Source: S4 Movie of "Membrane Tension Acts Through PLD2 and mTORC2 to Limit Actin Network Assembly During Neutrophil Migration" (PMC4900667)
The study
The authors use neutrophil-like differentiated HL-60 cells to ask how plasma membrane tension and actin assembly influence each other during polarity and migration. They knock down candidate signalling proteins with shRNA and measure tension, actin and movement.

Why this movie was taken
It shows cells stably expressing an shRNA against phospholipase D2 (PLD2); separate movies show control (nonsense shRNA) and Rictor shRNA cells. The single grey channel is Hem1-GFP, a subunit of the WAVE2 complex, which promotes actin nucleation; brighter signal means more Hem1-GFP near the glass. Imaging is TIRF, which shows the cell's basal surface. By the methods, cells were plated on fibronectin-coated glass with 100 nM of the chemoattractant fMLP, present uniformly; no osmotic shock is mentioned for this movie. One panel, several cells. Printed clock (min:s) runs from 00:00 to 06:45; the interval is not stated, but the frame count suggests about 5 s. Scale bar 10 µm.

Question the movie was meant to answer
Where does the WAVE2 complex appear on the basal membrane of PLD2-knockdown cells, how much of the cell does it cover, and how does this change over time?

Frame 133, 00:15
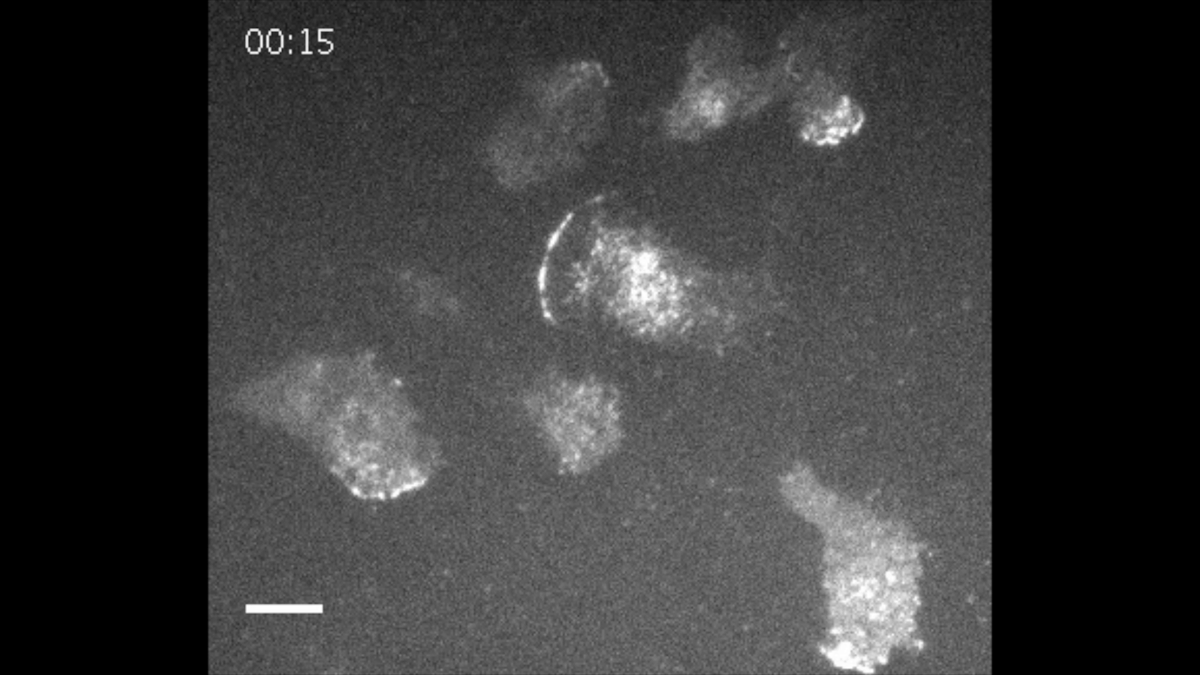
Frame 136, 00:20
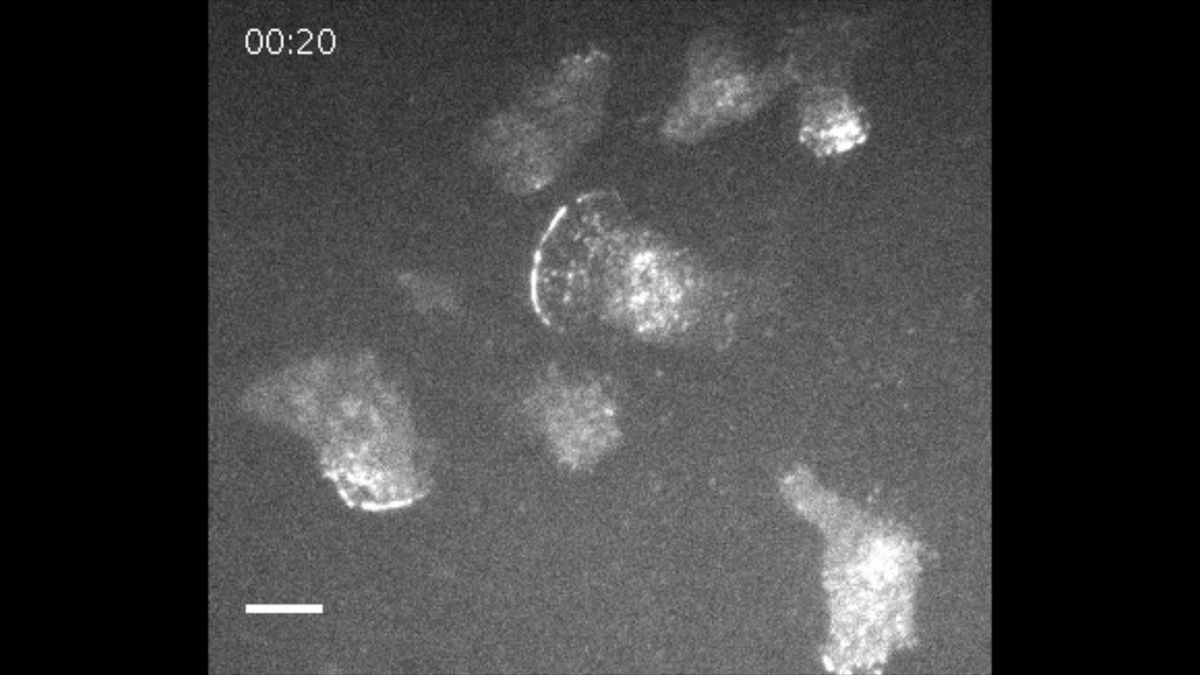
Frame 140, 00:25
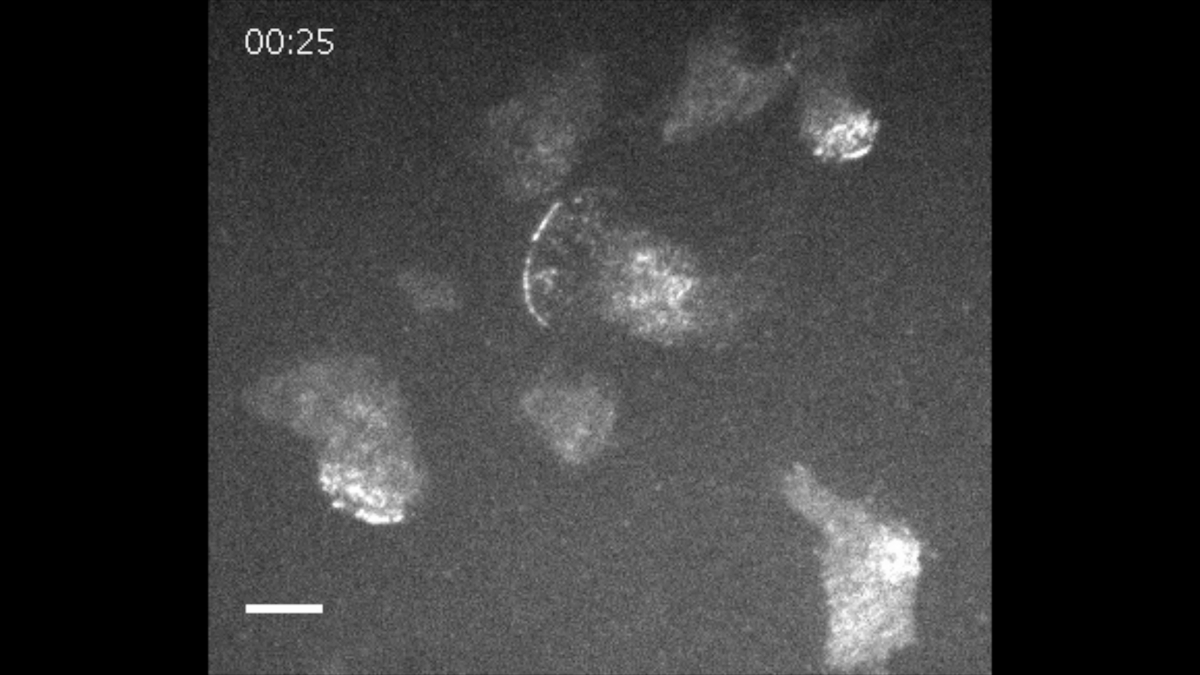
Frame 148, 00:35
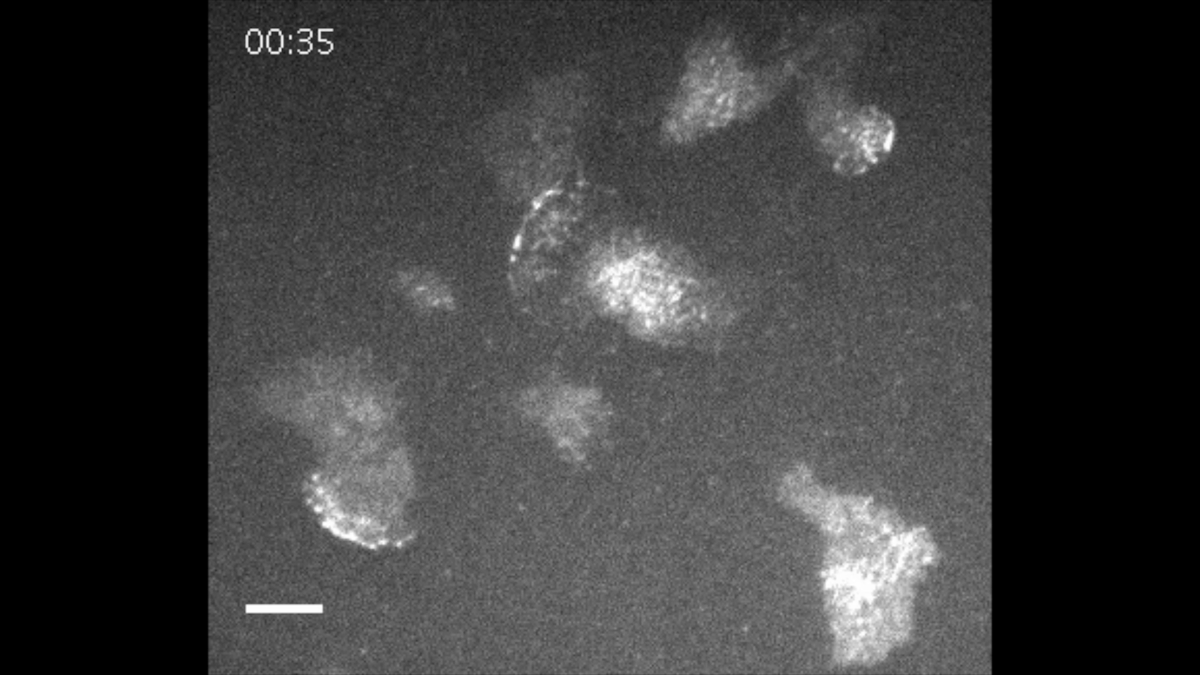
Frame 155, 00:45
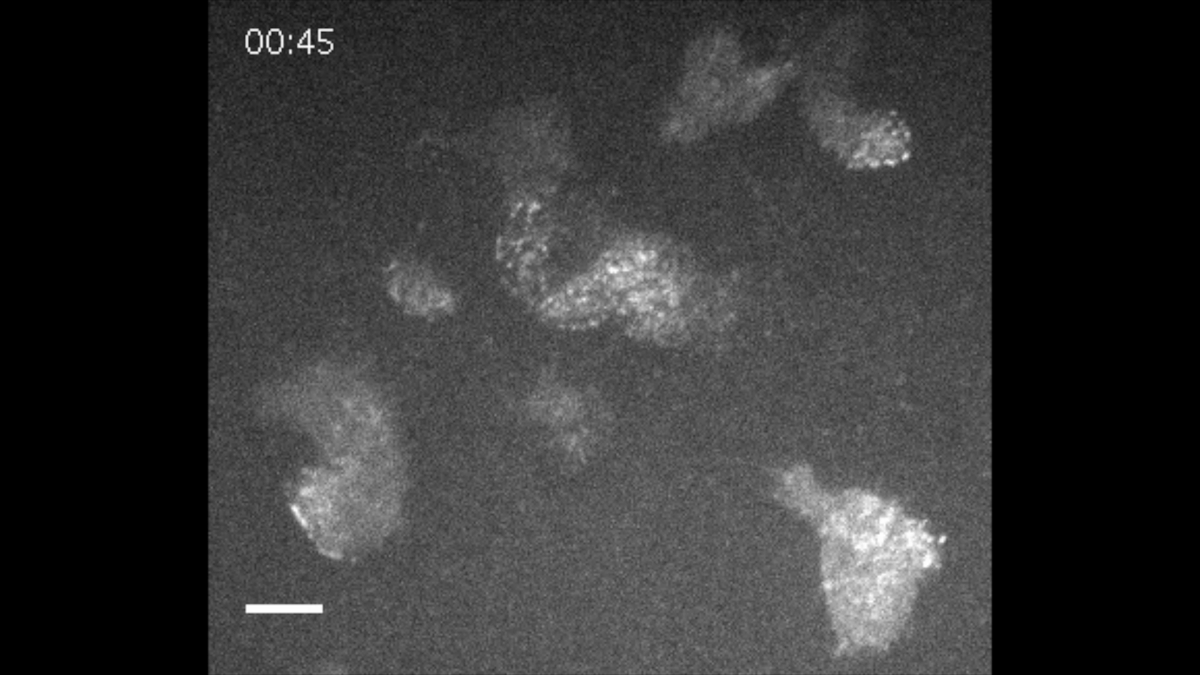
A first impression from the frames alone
A 20 s Hem1-GFP flash appears to keep time for almost the whole movie. The notes establish flashes every 20 s from 01:35 to 03:55, with later passes to about 06:00. The contact sheets suggest the rhythm is older and lasts longer: the base is also brighter at 00:15-00:20, 00:35 and 00:55, and again at 06:20. All fall close to one 20 s series. From about 04:10 the flash becomes a directional sweep, and by 05:40 an interior patch, yet the interval hardly changes. WAVE2/Hem1 waves and excitability are known in neutrophils. A wave of regular period over roughly 18 cycles, without moving the cell edge, looks more like an oscillator or rotating source than noise-triggered excitation (inference). With roughly 5 s sampling the period is coarse. The paper's control movie has no flash as strong and regular, but one field each cannot link it to PLD2.

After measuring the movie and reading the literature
A still cell's underside flashes every twenty seconds
In one almost motionless PLD2-depleted neutrophil-like cell, the fluorescent signal of the actin-nucleating WAVE2 complex brightened in the middle of the underside 21 times in a row, about every 19 seconds, but whether the complex gathers there or the membrane moves toward the glass is untested.

Three things could not be tested: no membrane marker separates recruitment from movement of the membrane toward the glass; 5 s sampling leaves aliasing open; and one field per genotype cannot tie anything to PLD2.

What is seen is solid. A nearly stationary PLD2-knockdown cell at the top of the movie flashes in Hem1-GFP 21 times in a row, from 0:20 to 6:35, almost doubling its signal. The movie holds 82 distinct images 5 s apart. Autocorrelation at 20 s is 0.77, beyond all of 20,000 shuffles; a second, spectral statistic did not exceed its null. The rhythm is present before 1:35 and after 4:00, as the first reader proposed. Of four traced cells this is the only one with a sustained beat; a central cell had one run of five beats 25 s apart, and two cells failed.

Details change. The period is about 20 s at first and nearer 18 s around 4:00-4:50. The flash is mainly interior, 2.5-fold at the centre. Early on, base and rim brighten together; later the delay is graded from lower left to upper edge. No fixed start or rotating source was shown. Edge position does not track the beat, within rather noisy traces. Lamp and focus artefacts are excluded by quiet empty glass and by the unrelated central cell.

My best explanation is a self-paced WAVE2/actin cycle of the ventral cortex (about 55%). Whether it is a true oscillator or excitation spaced by recovery is open. Membrane height is a serious rival (about 33%): relative texture is constant, and the rim does not regularly follow the centre. Moving patches and the later graded delay favour recruitment. In mast cells both go together.

Comparison across movies is weak. A whole-cell test gave 2 of 12 windows in PLD2, 0 of 28 in control and 1 of 10 in Rictor, so I withdraw the claim that Rictor cells lack rhythm. No PLD2 effect is claimed.

The paper averages WAVE2 area over time and models steady levels; the text and figures opened report no rhythm. The nearest paper opened describes ventral cortical oscillations in mast cells. Left as new is a long regular run in a neutrophil-like cell with a WAVE2 label, provided unread earlier Hem-1 papers do not already show it. It is a new case of a known kind.

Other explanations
1. Rhythmic change of ventral membrane height, with little change in Hem1 per area: about 33%, not excluded. For: a change of about 70 nm would suffice (assuming 100 nm penetration depth; inference); rim is steady; relative texture constant; early rim in phase, not delayed. In mast cells height does oscillate with cortical waves, up to about 140 nm (PMC5762918), so both may occur. Against: moving patches, graded delay late.
2. Aliasing of a 6.7 s or 4 s rhythm: about 7%. Five-second sampling cannot reject it. Against: plausible image-to-image progression and slow drift, neither decisive.
3. Noise-triggered excitation spaced by recovery time: cannot be separated from the best explanation.
4. Rotating/spiral source: under 10%; the delay map shows no full winding, though cycle-by-cycle rotation was not tested.
5. Illumination, autofocus, bleaching, compression, repeated frames: under 2%.
6. Neighbour contact: the beat runs without it, but the period shortens after contact begins; an influence on period is untested.

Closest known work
Nearest opened: PMC5762918 (Wu 2018, mast cells; passages): rhythmic ventral F-BAR/actin assembly with the edge not involved, spread as a gradient of timing, membrane height oscillating. Differs: FBP17/Cdc42, mast cells.
PMC11378572 (Chua 2024, mast cells; passages): Arp3, formin and Cdc42 oscillations with FFT peaks in 5-100 s and a membrane-marker control. Differs: cell and protein.
PMC10332813 (2023 review; passages): cites Hem-1 waves with excitable behaviour in neutrophils. Same protein and cell type; passages read describe waves organising the leading edge.
What is left as new: a long run of regular interior WAVE2-signal flashes in a neutrophil-like cell. Not checked: Weiner 2007 and the 2013 mast-cell paper on standing oscillations could not be opened (PMC numbers from memory); the first is the paper most likely to already contain this.

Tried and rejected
First crop was the wrong cell, replaced. Spectral-peak-fraction null not significant. Lower right cell: apparent 25 s peaks, but whole-trace p=0.27 (tile) and 0.95 (whole cell), windows p=0.033 and 0.011 at 4% amplitude: not counted. Left cell p=0.21. Fixed start site not supported. Constant 20 s clock rejected. Half-max area rejected because its threshold follows brightness. Regular centre-to-rim ring: not supported in numbers.
Tile scan: S4 148 of 6086, S2 2 of 2789, S3 0 of 996; it recovered 87-93% of tiles with this waveform added at full strength and 42-65% at half. My earlier use of this as 'almost absent in Rictor' is withdrawn: whole-cell averaging found a 25 s run in one Rictor window (autocorrelation 0.70, p=0.001). The whole-cell segmentation is itself crude: it caught the top cell in one of three windows by p<0.05, and that was the window 4:10-6:15.
Ten literature searches found no neutrophil WAVE2 standing beat; titles and abstracts of open papers only.

